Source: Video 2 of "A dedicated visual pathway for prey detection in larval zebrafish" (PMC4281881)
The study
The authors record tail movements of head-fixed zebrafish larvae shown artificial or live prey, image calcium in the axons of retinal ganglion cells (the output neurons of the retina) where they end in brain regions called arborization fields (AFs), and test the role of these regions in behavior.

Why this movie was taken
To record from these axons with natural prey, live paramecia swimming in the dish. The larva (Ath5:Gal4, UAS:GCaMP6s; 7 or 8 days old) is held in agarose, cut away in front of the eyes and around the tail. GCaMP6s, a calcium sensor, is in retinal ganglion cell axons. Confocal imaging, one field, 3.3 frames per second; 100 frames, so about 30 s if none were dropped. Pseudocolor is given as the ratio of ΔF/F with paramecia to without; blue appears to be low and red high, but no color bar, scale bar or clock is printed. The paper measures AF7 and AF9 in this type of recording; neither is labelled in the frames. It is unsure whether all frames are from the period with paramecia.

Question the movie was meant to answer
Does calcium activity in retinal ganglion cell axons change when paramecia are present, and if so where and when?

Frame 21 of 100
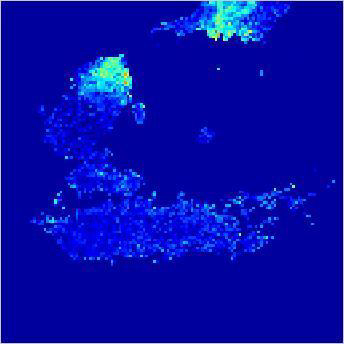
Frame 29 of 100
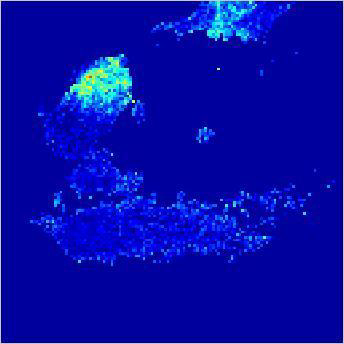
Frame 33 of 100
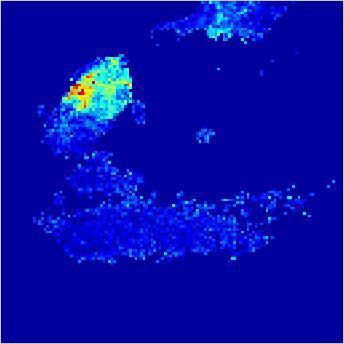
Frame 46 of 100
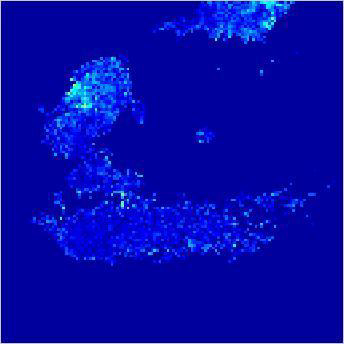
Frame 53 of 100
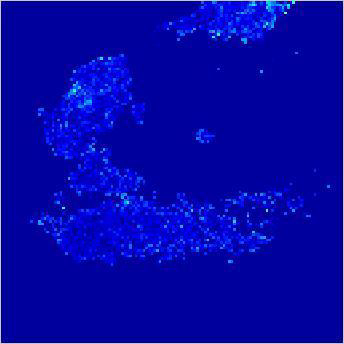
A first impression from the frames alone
Peak of axon calcium travels across one small arborization field. Frames show the strongest signal moving from the leading edge (frame 21) to the opposite flank (29-34), then recruitment of the middle and weakly the far end. Calcium does not diffuse between axons, so different ganglion cell terminals must be driven in sequence. Inference: a coarse visual map traced by a moving prey inside a small field. Cell types with different delays, or a receding front of slow indicator decay, are alternatives.

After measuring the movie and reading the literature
Prey signals move across a small visual area
In one young zebrafish exposed to live prey, activity in a small brain area fed by the eye spread in steps from one end toward the other, and later once in the opposite order, which fits the coarse map of visual space that the source paper already says this area holds, although prey position was not recorded.

What could not be tested comes first. Prey and eye positions were not recorded with the brain signal, there is one fish, and no matched time course without prey. The cause of the sequence is inferred.

Retinal ganglion cell axons in AF7, a small pretectal area of larval zebrafish, respond to prey. The first reader saw the calcium peak travel across the oval neuropil in frames 21-46. The oval is AF7, by match to Fig. 4D.

The observation holds. The brightest spot stays near the caudo-lateral tip until about frame 27, then shifts to the lateral flank and middle by frames 33-36. Half-rise times in 623 of 846 pixels run from frame 18 to 33 along the long axis, rho -0.95, and -0.54 to -0.98 over 27 settings. A common response with fixed gain and the paper's sliding baseline gave at most |rho| 0.40. In AF9, 6 of 1291 pixels rise. Two corrections: recruitment is stepwise (frames 17, 21, 28-30, 33), and the tip stays partly active while middle and weak rostral end join together.

The interpretation is only partly supported. Of three AF7 events, one has this order, one has the reverse (rostro-medial at 88, caudal at 94; rho +0.88), and one is weak with little order. Different terminals are therefore driven at different times, and one reversal speaks against fixed cell-type delays. A single axon arbor, in the one shown, fills only part of AF7. This fits a topographic map. It does not prove one moving prey: four steps would fall in a consistent order by chance with probability 0.083, both ends are bright at frame 1, and tectal events at frames 14 and 40 are out of step with AF7. The culture was dense, so several prey appearing in turn are as likely. Eye movements, differently tuned cell groups and spontaneous activity are not excluded.

The paper plots only maxima for this experiment and whole-AF7 responses to dots. Its Discussion already says AF7 contains a retinotopic map of mainly anterior visual space, citing Robles et al. 2014, which I could not open. Timing differences by map position are known in the tectum, and temporal retinal input to AF7 is confirmed anatomically.

What remains new is small: a position-resolved sequence in AF7 axons during exposure to live prey, in one fish. Filming prey and eyes during imaging, or sweeping one spot in opposite directions, would decide it.

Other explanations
1) Several prey at different positions in turn, no single trajectory: about as likely as one moving prey (about 40%, inside the 75%). For: dense culture, stepwise recruitment, both ends bright at frame 1, tectum out of step, chance order 0.083. Against: all increments in 17-33 move one way. Still needs a map.
2) Eye movement shifting the image over the retina: about 8%. Eye position is not recorded; agarose was removed in front of the eyes. It also needs a map.
3) B2 and D1 cells with different delays or direction preferences: about 8%. For: two RGC types feed AF7, and differently tuned subregions driven by different stimuli are not excluded. Against fixed delays: the order reverses once (1 event); intervals up to about 15 frames (4.5 s).
4) Spontaneous activity: about 7%. Occasional AF7 responses occurred without added prey; this movie has no matched control time course.
5) Processing artefact (sliding baseline, ratio map): about 4% for the order. Simulation did not reproduce it, but the baseline may depress the long-active tip and exaggerate the shift away from it.
6) Motion or z-shift: about 3%. AF9 flat, stack registered; hidden motion cannot be fully excluded.
7) Decay front from one common drive: less than 3%. New rises occur.

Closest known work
Nearest opened: PMC4281881 (source) states the AF7 retinotopic map, citing Robles 2014. Left as new: only the position-resolved time sequence of AF7 axon activity with live prey, in one fish. Robles 2014 itself was searched by title, not found and not opened, so it may already contain more.
PMC4386024 (opened): tectal clusters separated by rostrocaudal position through response timing to visual cues; nearest functional analogue, but tectum.
PMC7550190 (opened): retinotopic focus of activity in tectum (citing Muto 2013); AF7 collaterals feed SO; no AF7 map in passages read.
PMC3678101 (opened): tectal responses to a swimming paramecium; different area.
PMC11051655 (opened): ventrotemporal RGCs project to AF7 and anterior tectum; anatomy.
PMC5411483 (opened): pretectal cells ventral to AF7 without direct RGC input respond to prey in a limited frontal area.
PMC6783268 (opened): hunting-initiation neurons near AF7; no AF7 axon map in passages read.

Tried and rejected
Common drive with fixed gain, noise and sliding baseline: did not reproduce the order. Decay-only front: rejected by new rises. Fixed onset order: one reversed event. Displayed drift, duplicates, saturation: not found. Smooth constant-speed wave: not supported, recruitment is stepwise. AF7-tectum lock-step as evidence for one prey: not seen (tectal onsets 14 and 40). Statistical proof of a single trajectory: failed, chance 0.083 for four steps. Event 58-68: order weak and setting-dependent, not used as support.

